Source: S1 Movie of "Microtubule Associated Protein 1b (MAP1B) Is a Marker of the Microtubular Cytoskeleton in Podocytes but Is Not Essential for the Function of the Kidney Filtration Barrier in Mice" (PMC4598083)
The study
The authors ask where the microtubule-associated protein MAP1B is found in podocytes, the cells of the kidney glomerular filter, and whether it matters for the filter, using kidney tissue, knockout mice and a cultured podocyte line.

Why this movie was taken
It is part of the live imaging of the cytoskeleton itself, with no drug or knockout mentioned. The cells are immortalised human podocytes (temperature-sensitive SV40 T line), described as differentiated, stably expressing GFP-alpha-tubulin after lentiviral transduction. The single greyscale channel is the GFP signal, which reports tubulin and so microtubules; there is no separate marker for actin, nuclei or membrane. Filmed on a Nikon BioStation IM, 20x objective; one panel, 67 images, about 15 min apart, printed clock from 0 h to 16 h 30 min. Scale bar 10 µm. S2 Movie has the same caption; this file was matched to S1 by file order.

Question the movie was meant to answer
How is the microtubule cytoskeleton of a differentiated cultured podocyte arranged, and does it change over several hours?

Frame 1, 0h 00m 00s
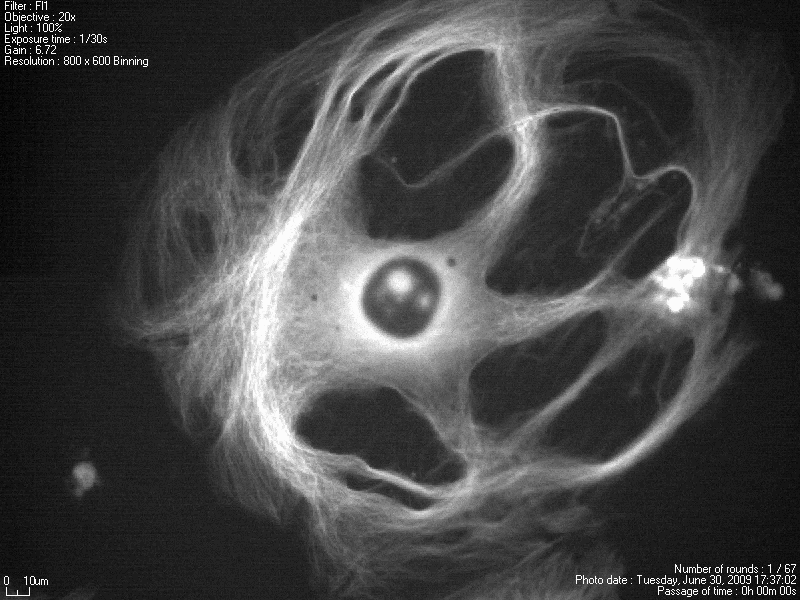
A podocyte wraps kidney capillaries with a large cell body, thick primary processes built on microtubules, and fine actin-based foot processes that form the filter. In other work, microtubules support those primary processes and carry traffic along them, and MAP1B binds and helps stabilise microtubules. GFP-alpha-tubulin reports polymer plus free tubulin here, so the movie tests whether this scaffold holds or is remodelled over hours. Single microtubules usually turn over within minutes, so images 15 min apart can follow bundles but not individual growing ends.

At the start, this is a very widely spread interphase cell, over 200 µm across, with no spindle. Its nucleus excludes most tubulin, apart from a few bright spots of uncertain origin, while the surrounding cytoplasm glows, probably because it is thick and rich in both microtubules and free tubulin. Microtubules are gathered into spokes leaving the cell body and thick arcs joining them, then splay into fine, curving arrays at the periphery. Between the bundles lie smooth-edged, tubulin-poor windows. Without a membrane marker, these could be thin cytoplasm or true openings. A slender, kinked tubulin-containing strand crosses two windows and a bundle, perhaps a process of this cell or of a neighbour.

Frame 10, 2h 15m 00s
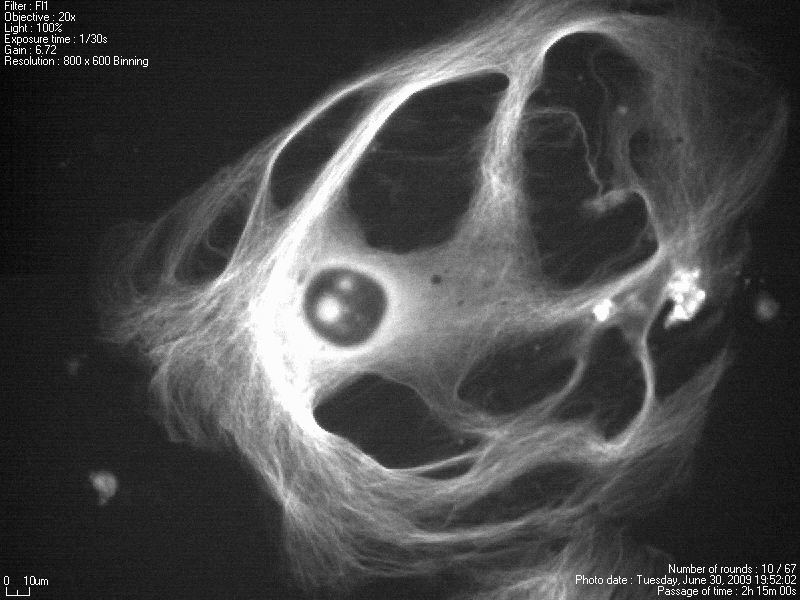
The podocyte stays in interphase but rebuilds its scaffold within about two hours, so the network is not static. Several parallel strands beside the cell body close their gaps and merge into one dense cable, while an outer arc sharpens around a widening window. Crosslinking by microtubule-associated proteins and actomyosin tension could both draw bundles together; this label cannot separate them. Near the cell body, tubulin-rich cytoplasm spreads between spokes, while distal spokes bend and rearrange.

The nucleus turns back and forth, its bright spots rotating together, then shifts toward the thick cable, mostly in the last 45 minutes, leaving a nearby vacuole-like dark spot behind. In other cells, dynein and kinesin pulling on the nuclear envelope do this; actomyosin is an alternative. The spots therefore belong to the nucleus or are attached to it.

The kinked strand fades and breaks up in one window and shortens in the other. Faint filaments crossing the windows favour thin cytoplasm there, though a neighbour's process remains possible.

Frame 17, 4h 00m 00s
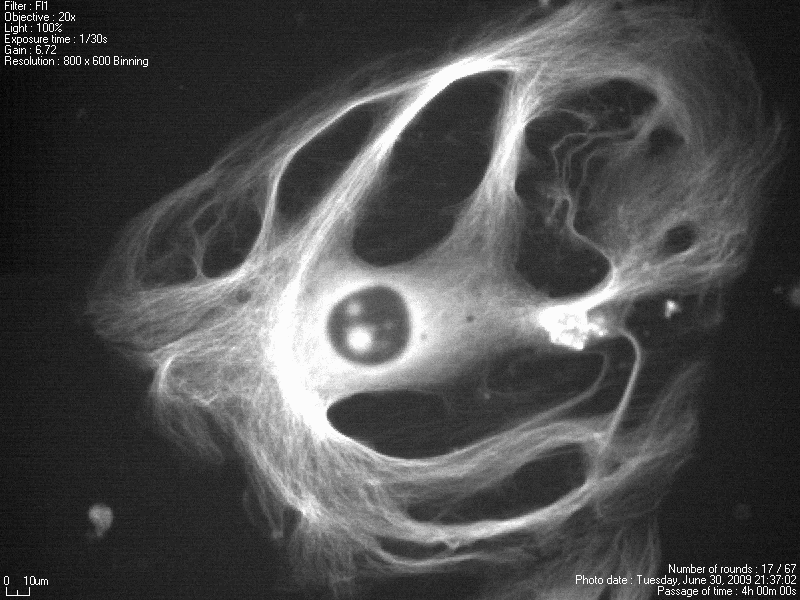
The podocyte is now pulling parts of its scaffold inward while spreading tubulin-rich cytoplasm elsewhere. Near the tip of a spoke, the larger of two very bright clusters, probably aggregates or adhering debris, travels toward the cell body at roughly 0.45 µm/min, catches the slower, smaller one by about 3 h 30, and the pair then continues at roughly 0.35 µm/min. This pace would suit actomyosin contraction or cortical flow better than direct motor transport, but actin is unlabelled. A notch deepens between the two peripheral lobes beside them.

Fine microtubule arrays invade the adjoining window from the cell's outer side, and several wavy strands form beside the shrinking remnant of the kinked one. Compression of bundles as the window narrows could explain the waves. In the other window, where the kinked strand had faded, it does not return. The neighbouring spoke tightens, the bridge between two windows on the other side of the cell body disappears, and another window there gains a sharp rim.

The nucleus rotates about 40° and moves away from the thick cable, so its earlier approach was temporary.

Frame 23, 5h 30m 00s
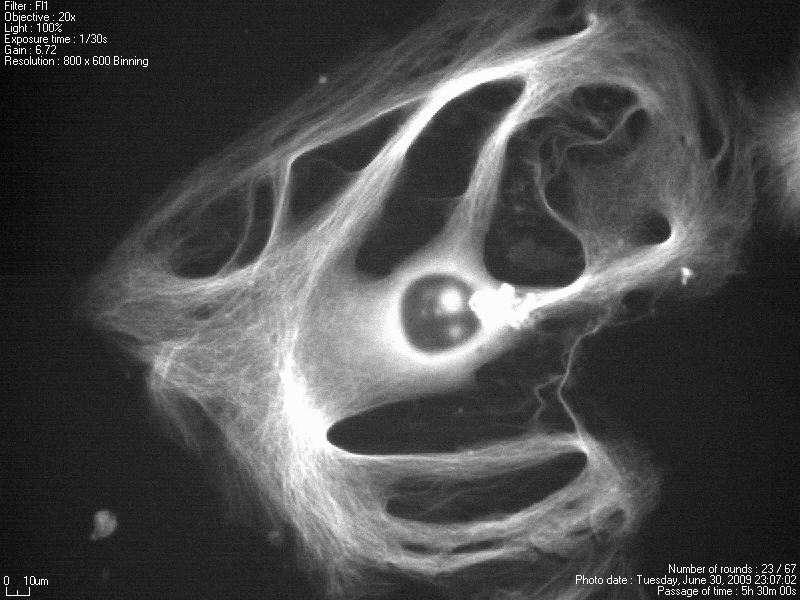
The podocyte is repositioning its nucleus while its scaffold reorganises under apparent tension. The nucleus travels about 30 µm away from the thick cable, which loosens and loses density behind it. The bright clusters move a similar distance inward, meet the nucleus by about 5 h and then overlap its edge. Internal aggregates drawn toward the cell centre or surface debris carried by cortical flow could both explain this. They travel farther than the adjoining lobe, so contraction of that lobe alone is not enough.

The nucleus also rolls nearly half a turn, fastest between 4 h 30 and 5 h 15. It turns about 80° in the 15 min after the clusters first reach it and slows only afterwards, so contact alone does not stop it. Off-centre motor pulling or actomyosin forces could supply the torque.

The fan-shaped base of a neighbouring spoke narrows. Across the deepening notch, the cable linking the two peripheral lobes thins into a kinked but still continuous strand as the lobe margin withdraws, a looped strand beside it folds up, and the lobe's inner bundle straightens. The link is probably slackening while tension shifts onto that inner bundle, though forces are not measured.

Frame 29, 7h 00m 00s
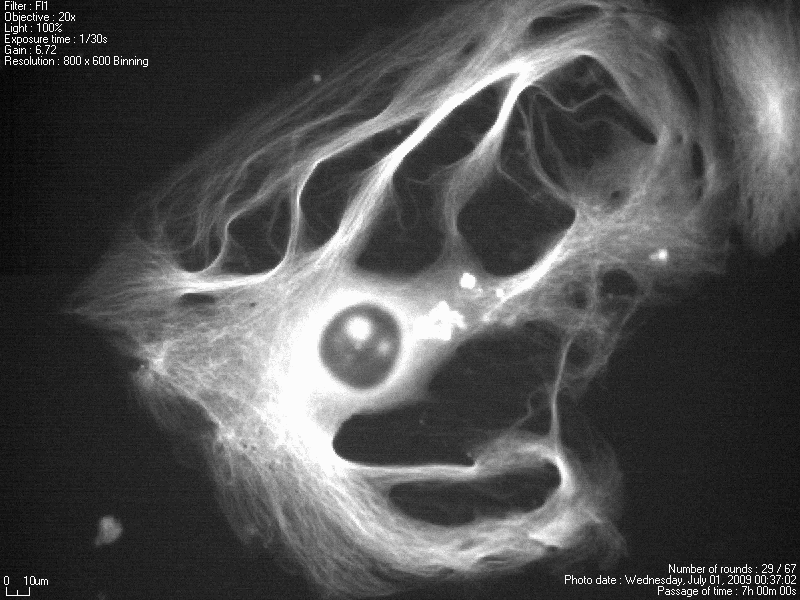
The podocyte reverses its nuclear movement, so the earlier excursion was temporary too. The nucleus travels about 35 µm back toward the thick cable at a steady 0.4 µm/min, and the tubulin-rich perinuclear cytoplasm moves with it. The main bright cluster follows until about 6 h 45, leaving fragments behind from 6 h 30, then separates from the nucleus. It was therefore not firmly anchored there. The nucleus barely turns until 6 h 15, then swings about 40° one way and about 80° back by 7 h, as the cluster fragments and separates. Shared traction on both could explain the timing, but one coincidence shows no cause.

As the nucleus withdraws, the nearby spoke thins to a narrow, bent neck at its base while its outer part tightens. Microtubules are probably being lost or drawn out of the base as the windows beside it widen. Along the opposite margin, the outer sheet separates into wavy strands.

The strand across the notch straightens and thickens, so this lateral link is being rebuilt or loaded again rather than lost. The lower lobe retracts, and a neighbouring cell advances toward the upper lobe; no response to it is demonstrated.

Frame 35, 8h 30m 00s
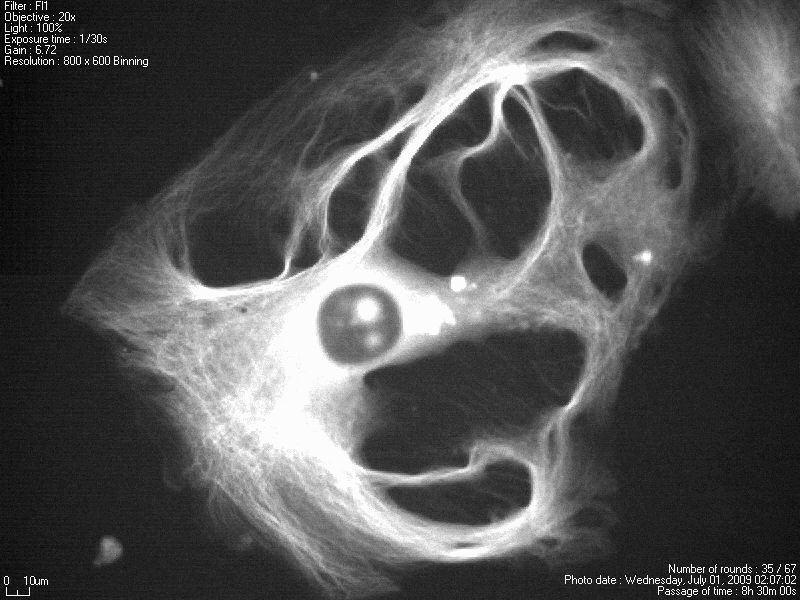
The podocyte is joining fine strands into fewer, thicker tracts and dismantling others, so its scaffold is remodelled without an overall collapse. Beside the upper junction, slender filaments draw together from about 7 h 30 into a long curved spoke, while the window beyond clears and the original short cable along its rim loses density. The spoke next to it keeps thinning. Zippering by crosslinkers or tension, with tubulin turnover, could do this.

Along the opposite margin, two struts slide toward each other along the cell-body edge, enlarging the window behind them, then fray at their bases by 8 h 30. Their attachments are evidently movable, probably under lateral tension. The strand across the notch broadens into a band joined to the surrounding network, as the lower lobe contracts further.

The nucleus slows to about 0.1 µm/min and rocks back and forth by up to about 40° between images. The bright cluster appears to lie against it again, though saturation hides the contact; if they do touch, contact does not lock the nucleus. The neighbour withdraws.

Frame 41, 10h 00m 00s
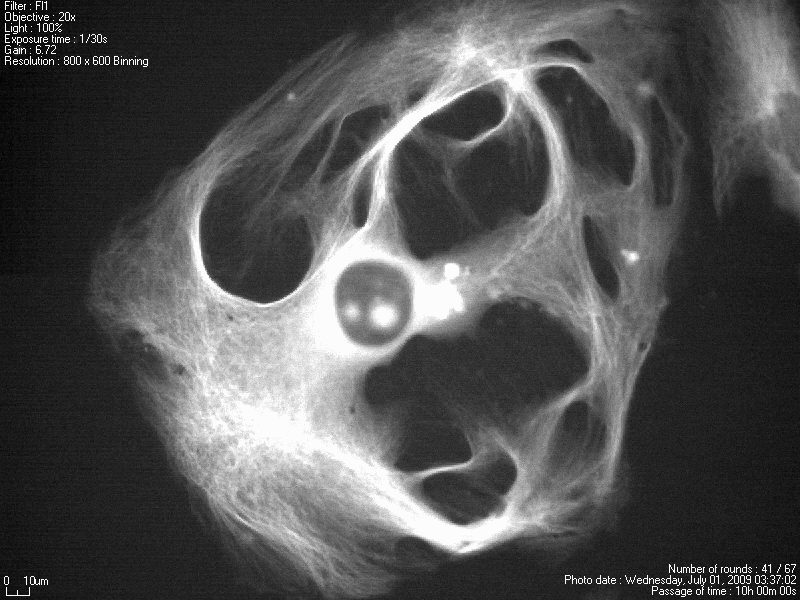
The podocyte keeps zipping its struts together and now rounds up its windows, as expected when tension in bundled rims is redistributed. The outer arc and main spoke close onto each other, reducing the window between them to a slit. Along the cell-body edge, the two frayed struts are absorbed into the spoke's base, and the window they leave gains a smooth, bowed rim as the pointed outer corner retracts. In the central window, the kinked spoke's upper arm swings into an arc joined to the main spoke, while its lower arm fades, probably through depolymerisation or thinning.

Opposite, the notch fills: its linking band becomes a nearly straight margin enclosing a new small window. Tubulin-containing sheets also re-enter the large window below the nucleus, favouring thin cytoplasm that can be refilled.

The nucleus drifts roughly 10 µm from the thick cable, and the cytoplasm behind it loses density. It turns roughly 110°, mostly between 9 h 30 and 9 h 45, while the cluster appears to dent it, so an object pressed against it does not prevent rolling.

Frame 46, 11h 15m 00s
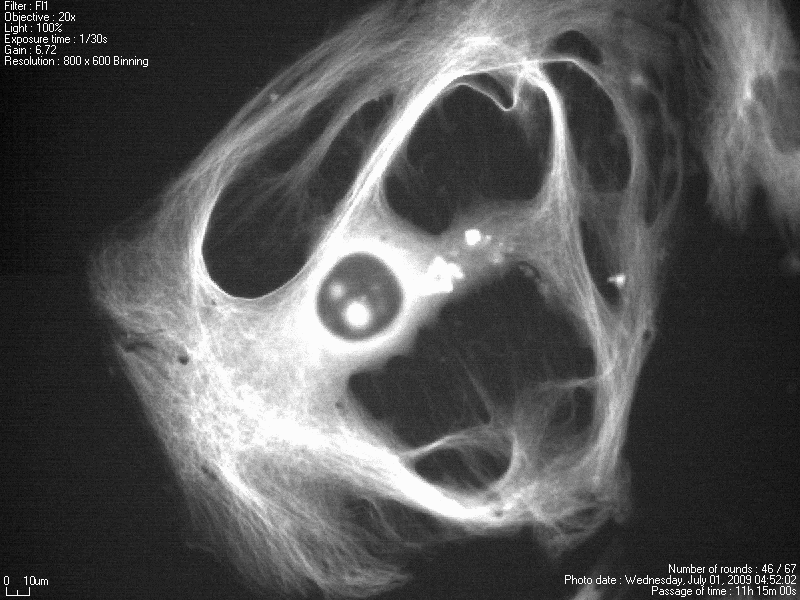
The podocyte is consolidating its scaffold along lines of probable tension. The outer arc and main spoke finish zipping together by about 11 h, forming one nearly straight microtubule cable past the nucleus. In the central window, the looped strand retracts toward the upper junction as a small V. Progressive crosslinking under pull fits both changes, though motors could also slide the bundles together.

Below the nucleus, the tubulin-containing sheets clear again, so that refilling was temporary. The bay-like cell-body margin straightens and the window enlarges, crossed by thin, straight filaments that support a remaining cytoplasmic layer there.

The nucleus turns about 45°, mostly before 10 h 45, shifts about 6 µm from the main bright cluster and becomes rounder. Losing its dent as they separate suggests local pressing rather than lasting deformation. The clusters instead travel about 10–15 µm with the cytoplasmic bridge, evidence that they are attached to or carried by it. Along the lower outer margin, tubulin thins beneath the thick rim, leaving splayed, wavy strands.

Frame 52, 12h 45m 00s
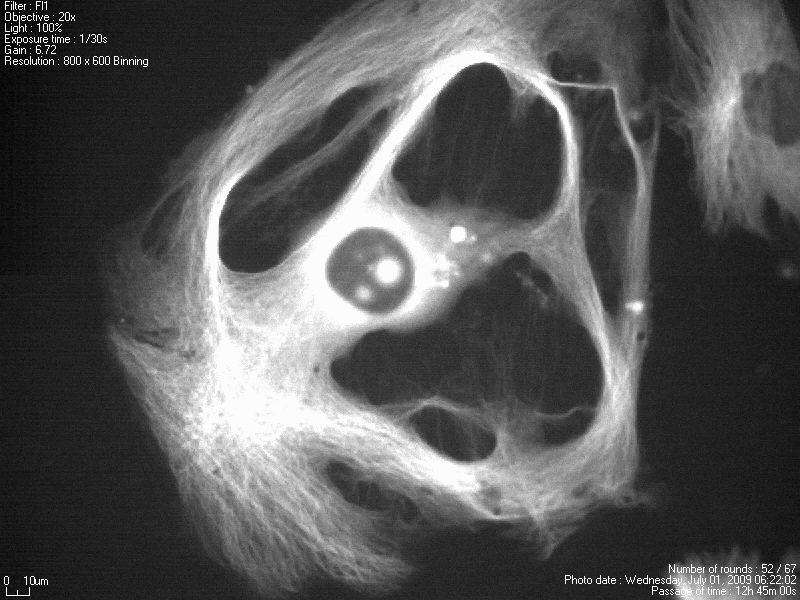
The podocyte is drawing in its lateral sheets and concentrating microtubules in the remaining rims. Toward the neighbouring cell, the outer sheet loses tubulin and narrows to a thin cable with a sharp corner. Straight segments on either side suggest tension between a few attachment points, though adhesions are unlabelled. The neighbour moves closer, and from about 12 h to 12 h 15 its fine tubulin-containing projections reach the outermost strand and overlap it. They could hold or pull the margin, but the sheet was already thinning and overlap does not prove adhesion. In the central window, the V is absorbed into the upper junction by 12 h 30, leaving a smooth arch.

Below the nucleus, a small window opens at 11 h 45 beside the large one, and the strand between them disappears by 12 h. Windows can therefore enlarge by merging. The thick cable frays toward its far end, while a gap opens along its outer side.

The nucleus rolls roughly 150° by 12 h, then reverses about 60°, suggesting shifting torque rather than one fixed motor direction. It dips toward the cable, then moves away. The main cluster loosens into smaller spots, favouring a weakly held aggregate over one solid body.

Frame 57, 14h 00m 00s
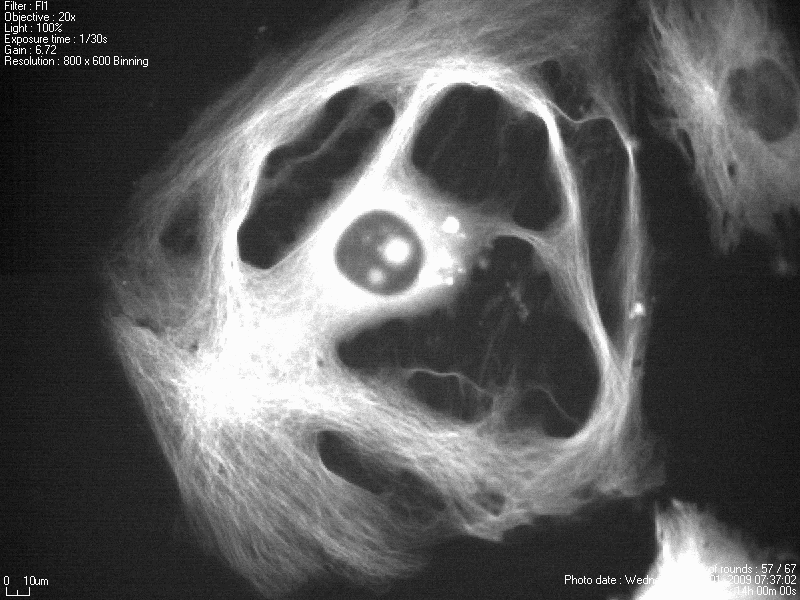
The podocyte is partly undoing the consolidation of the past hours: strands slacken and compact rims splay, as expected if tension falls or new attachments redirect it. By 13 h the thin outer cable loses its sharp corner and sags. The strands in the window beside the thick arc and across the large window then become wavy, and smooth window rims turn scalloped. The upper arch broadens as its window shrinks, while the thick lower cable disperses into fine filaments. Reduced pull, compression as windows narrow, or loosened crosslinking could each do this.

The tubulin-rich bridge beyond the bright clusters thins from below, leaving a narrow arched link to the far spoke, while the large window expands upward. Dense cytoplasm meanwhile concentrates around the nucleus and at the cable's base.

The nucleus moves about 8 µm away from the cable. It turns roughly 45° by 13 h 45, then swings most of the way back by 14 h, supporting shifting torque. Another cell approaches the lower corner without visible contact.

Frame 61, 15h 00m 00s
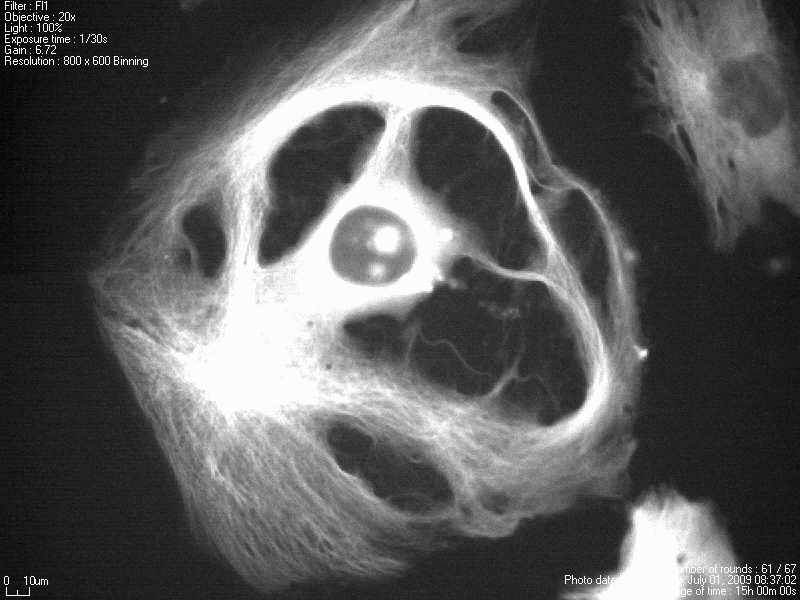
The podocyte tightens its scaffold again, so last hour's slackening was temporary or local. The upper arch gathers tubulin into one thick, continuous bow over two windows and moves toward the nucleus, shortening the spoke between them. Microtubule sliding or actomyosin contraction could do this. The link to the far spoke loses its broad tubulin-rich sheet and becomes a thin cable.

The outer corner facing the neighbour holds until 14 h 45, then it and the margin above pull inward by roughly 25–30 µm within 15 minutes, while the lower end of that margin stays put, folding its strands toward the far spoke. Such an abrupt, hinged step suggests an attachment released under tension, though adhesions are unlabelled. The neighbour's fine projections have parted from the margin by 14 h 15, so loss of that contact came at least half an hour earlier.

The window below the thick cable widens, while filaments and a thin strand divide the large window beside the nucleus.

The nucleus barely travels, but turns about 25° by 14 h 30 and then about 45° the other way. The haze over it brightens, probably from thicker tubulin-rich cytoplasm above or below as the cell draws in.

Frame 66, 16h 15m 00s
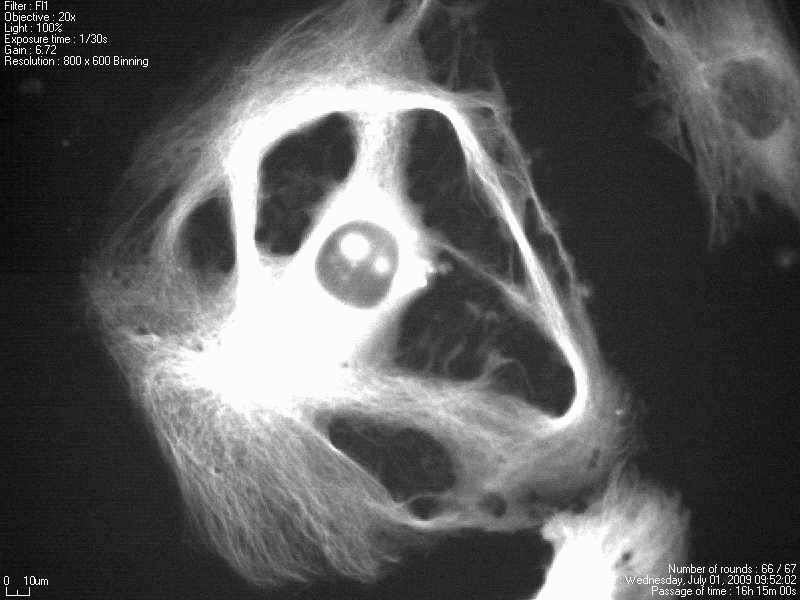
The podocyte pulls its far side straight after the corner release. The bowed far spoke straightens above the lateral link by 15 h 30, then becomes an almost straight cable down to the lower corner by 16 h 15. The outer margin beside it shifts inward by roughly 20–35 µm, squeezing the windows beside the spoke into slits. Loss of outward pull, leaving tension along the cable unopposed, would explain this and is consistent with attachment release. The lateral link first splays, then tightens into a thin, straight strand.

Tubulin-rich cytoplasm fills the small window beneath the nucleus by 15 h 45, and wavy filaments multiply in the large one, again favouring thin cytoplasm there. The upper spoke broadens while the window beside it shrinks.

The nucleus moves about 10 µm toward the thick cable's base and turns roughly 80–90° by 16 h, then pauses or rocks slightly back. The lower neighbour's edge meets strands at this cell's corner by about 15 h 15 and increasingly overlaps it by 16 h 15. That contact follows the abrupt corner withdrawal but precedes much of the straightening, so it cannot have started the release, yet it could have contributed afterwards.

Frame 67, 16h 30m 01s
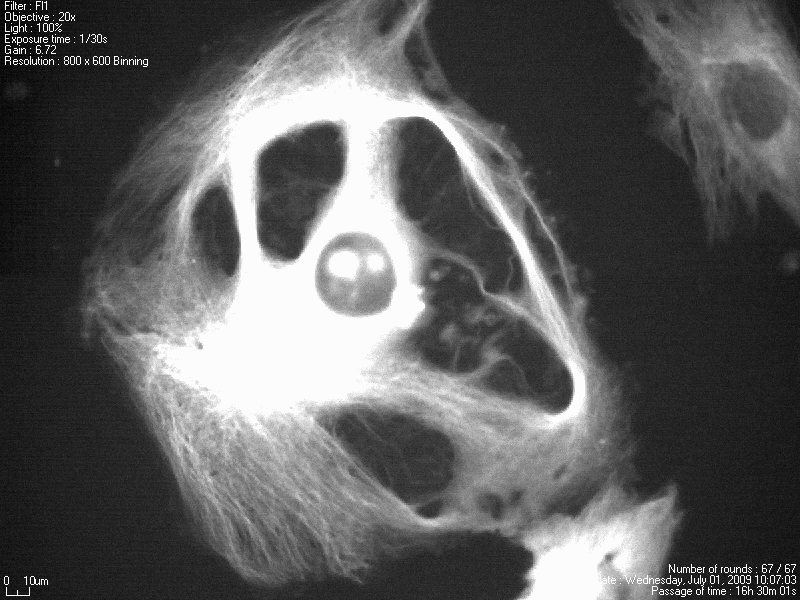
The podocyte withdraws another part of its edge: the upper outer margin sweeps inward by about 20 µm in 15 minutes, and its thin window collapses as the strands fold against the arch. This second abrupt step again resembles release of an attachment under tension, though adhesions are unlabelled. The lateral link, taut 15 minutes ago, now kinks although the far spoke stays straight, so tension changes locally rather than across the whole scaffold. The upper arch and nucleus move together by roughly 4 µm, which could give the link some of its slack, and the upper spoke gains tubulin density, probably as microtubules are compacted.

In the large window, wavy filaments give way to patches and small rings, perhaps thin cytoplasm breaking up or membrane ruffling. The lower window absorbs its small neighbour, another merger. The nucleus turns roughly 35°. The neighbouring cell advances farther along the lower corner.

Over 16.5 h this cell never enters mitosis and keeps a spoke-and-arc plan while its parts are continually rebuilt. The movie cannot assign this to MAP1B, which is neither labelled nor altered.

